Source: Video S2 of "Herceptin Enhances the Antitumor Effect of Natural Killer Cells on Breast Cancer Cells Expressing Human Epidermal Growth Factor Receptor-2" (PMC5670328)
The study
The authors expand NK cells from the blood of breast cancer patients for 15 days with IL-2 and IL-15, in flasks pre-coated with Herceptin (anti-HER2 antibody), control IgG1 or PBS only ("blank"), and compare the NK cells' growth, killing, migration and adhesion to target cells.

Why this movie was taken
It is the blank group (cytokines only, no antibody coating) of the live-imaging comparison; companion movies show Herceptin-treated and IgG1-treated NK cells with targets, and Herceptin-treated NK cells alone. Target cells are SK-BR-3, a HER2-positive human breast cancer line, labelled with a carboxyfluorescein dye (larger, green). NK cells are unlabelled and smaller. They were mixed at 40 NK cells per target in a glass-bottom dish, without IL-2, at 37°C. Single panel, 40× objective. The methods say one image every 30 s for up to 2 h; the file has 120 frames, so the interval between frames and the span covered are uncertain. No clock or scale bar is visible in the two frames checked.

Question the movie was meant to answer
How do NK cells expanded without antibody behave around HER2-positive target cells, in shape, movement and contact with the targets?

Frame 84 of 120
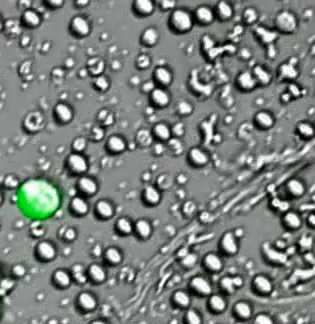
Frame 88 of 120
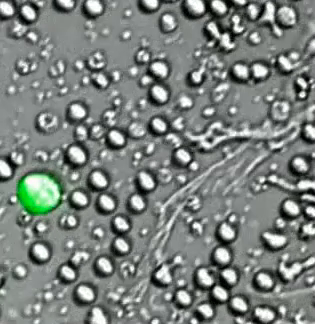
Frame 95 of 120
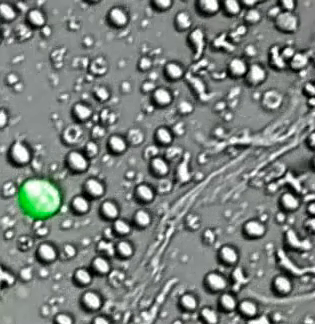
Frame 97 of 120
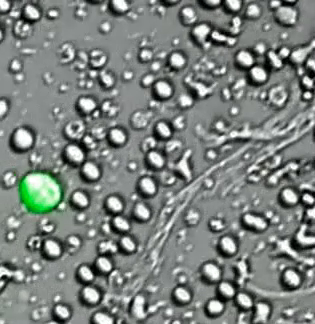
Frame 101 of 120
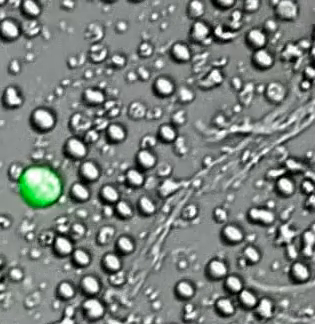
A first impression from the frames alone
A refractile round cell appears to turn abruptly into a pale, granular ring and stays that way: a probable death of an unlabelled cell. Seen: a bright, dark-rimmed round cell is at this place in frames 76-84. At frame 86 a pale, low-contrast ring with a darker centre occupies nearly the same position relative to the target, and it stays there without visible shape change through frame 120. Established: sudden loss of refractility with a persistent ghost outline fits membrane rupture or necrotic swelling. Inference: an NK cell (or another unlabelled cell) died between frames 84 and 86. The notes describe no discrete death. It falls just before the strand bundle rearranges at 87-88, so the two events may be linked, for example by mechanical disturbance or release of cell contents, but the timing may be coincidence. Swapping of two cells, or a focus shift, could mimic it.

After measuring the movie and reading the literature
One bystander immune-sized cell abruptly becomes a ghost
Between two consecutive frames, one unlabelled lymphocyte-sized cell far from the cancer cell lost its bright, glassy look and became a pale ring that stayed to the end of the film, which is most simply explained by its membrane bursting, although no death dye was used.

What cannot be tested comes first: the film carries no viability dye and no NK label, so membrane rupture and cell identity are inferences, and the event is one cell in one movie.

The observation itself is firm. A round, glassy, unlabelled cell sits beyond the strand bundle, far from the SK-BR-3 target. It is normal in frame 84 and can be followed back to frame 60. In frame 85 a pale ring with a darker middle lies within 2 px of the same spot. Its bright centre falls from 255 to 84 and its dark rim fades from 48 to 83. In the same step 44 of 47 refractile detections find a partner, and none of the 44 shows a comparable loss. That excludes defocus of the field. A pale crescent beside it is present before and after, and no displaced round cell appears nearby, which argues strongly against a swap. The ring remains at frame 120. It is not wholly static: it shifts about 12 px as the strands change at 86-88, and its core brightens late.

The simplest reading is lysis, at about 80%. Loss of cell mass at rupture is the known label-free sign of lytic death (PMC6994697). Swelling is at the pixel limit and no blebbing stage is resolved. Rapid flattening of a live cell is the main remaining rival. No refractile cell touches it in the last three frames, so killing by a neighbour has no support, though it lay near a doublet around frames 75-77.

The visible strand change follows the loss by two to three frames and so did not precede it. Whether the death affected the strands is untested.

A complication: in Figure 3A the Blank panel marked 0 min matches about frame 104, ghost included, and the panel marked 120 min matches frame 2. Target area and debris trends favour the file order, in agreement with Video 3; debris in Video 4 agrees, and Video 1 is uninformative. I infer exchanged panels, with about 5% left for a reversed film.

No equally clear case was seen in 0 of 3 companion movies, but the search had many false hits, so rarity is not established. I found no mention of such deaths in the paper's imaging text. One death in a crowded, debris-filled, IL-2-free culture is real, unreported and ordinary.

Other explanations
1) Swap of two cells between frames, about 3%. For: frames are coarse in time. Against: same centre within 2 px, pale neighbour present throughout, no displaced round cell.
2) Focus or optical change, about 2%. For: strands look different at 87. Against: 0 of 44 matched neighbours change comparably; the state lasts to 120.
3) Live cell flattening or spreading, about 10%. For: pale look, edge 1-2 px wider in 85-88, later core brightening. Against: complete in one frame, no protrusions, ring shape kept.
4) Time-reversed film, so a ring turned into a refractile cell, about 5%. For: Figure 3A's Blank '0 min' panel matches about frame 104 and its '120 min' panel frame 2. Against: labelled target area falls in main (1101 to 979) as in Video 3 (1326 to 1158), and debris rises in main (684 to 726, rho 0.58), Video 3 (390 to 545) and Video 4 (283 to 362). Neutral: Video 1 shows no debris trend (rho -0.09) and its target leaves the field; Video 4 has no usable target. Video 3 agrees with its own panel order. Exchanged Blank panels are an inference.
5) Killing by a neighbouring cell, a cause within the 80%: not supported, since no refractile cell touches it in 82-84; not excluded for earlier contact (it is next to a doublet in 75-77).

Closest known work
PMC6994697 (passages opened), the nearest: label-free quantitative phase films of lytic death, with swelling, membrane rupture and a steep fall in cell mass. Same: abrupt label-free loss of optical density. Differs: drug-treated adherent epithelial lines, with caspase and PI checks. Left as new: only that one unlabelled, non-touching lymphocyte-sized cell does this in this film.
PMC2980494 (passages opened): dying 721.221 cells recognised by calcein leakage in microwells built for NK imaging. Differs: dye readout, not NK cells.
Abstracts only, not opened: PMC12384366 (HeLa necrosis), PMC5673064 (cytokine-withdrawal death of mutant mouse NK cells), PMC9754625 (NINJ1 rupture); none tests this case.

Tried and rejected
Automatic tracking of the ring after frame 86 jumped to wrong objects and was replaced by view-guided, template-refined positions. Event searches in checks gave hundreds of false hits; a check used a ring profile built from wrong positions; the a check census missed the known event, so its zeros do not count. A check recovered it but had 43 forward and 42 reversed hits above threshold in the main movie, so the automatic count carries no weight as a time arrow or as a rate. The first neighbour control matched only 27 of 47 cells; it was redone and matched 44 of 47. A second pale ring near the target was already pale on entry at about frame 77. The background colour ramp was dropped as a time arrow because compression could cause it.

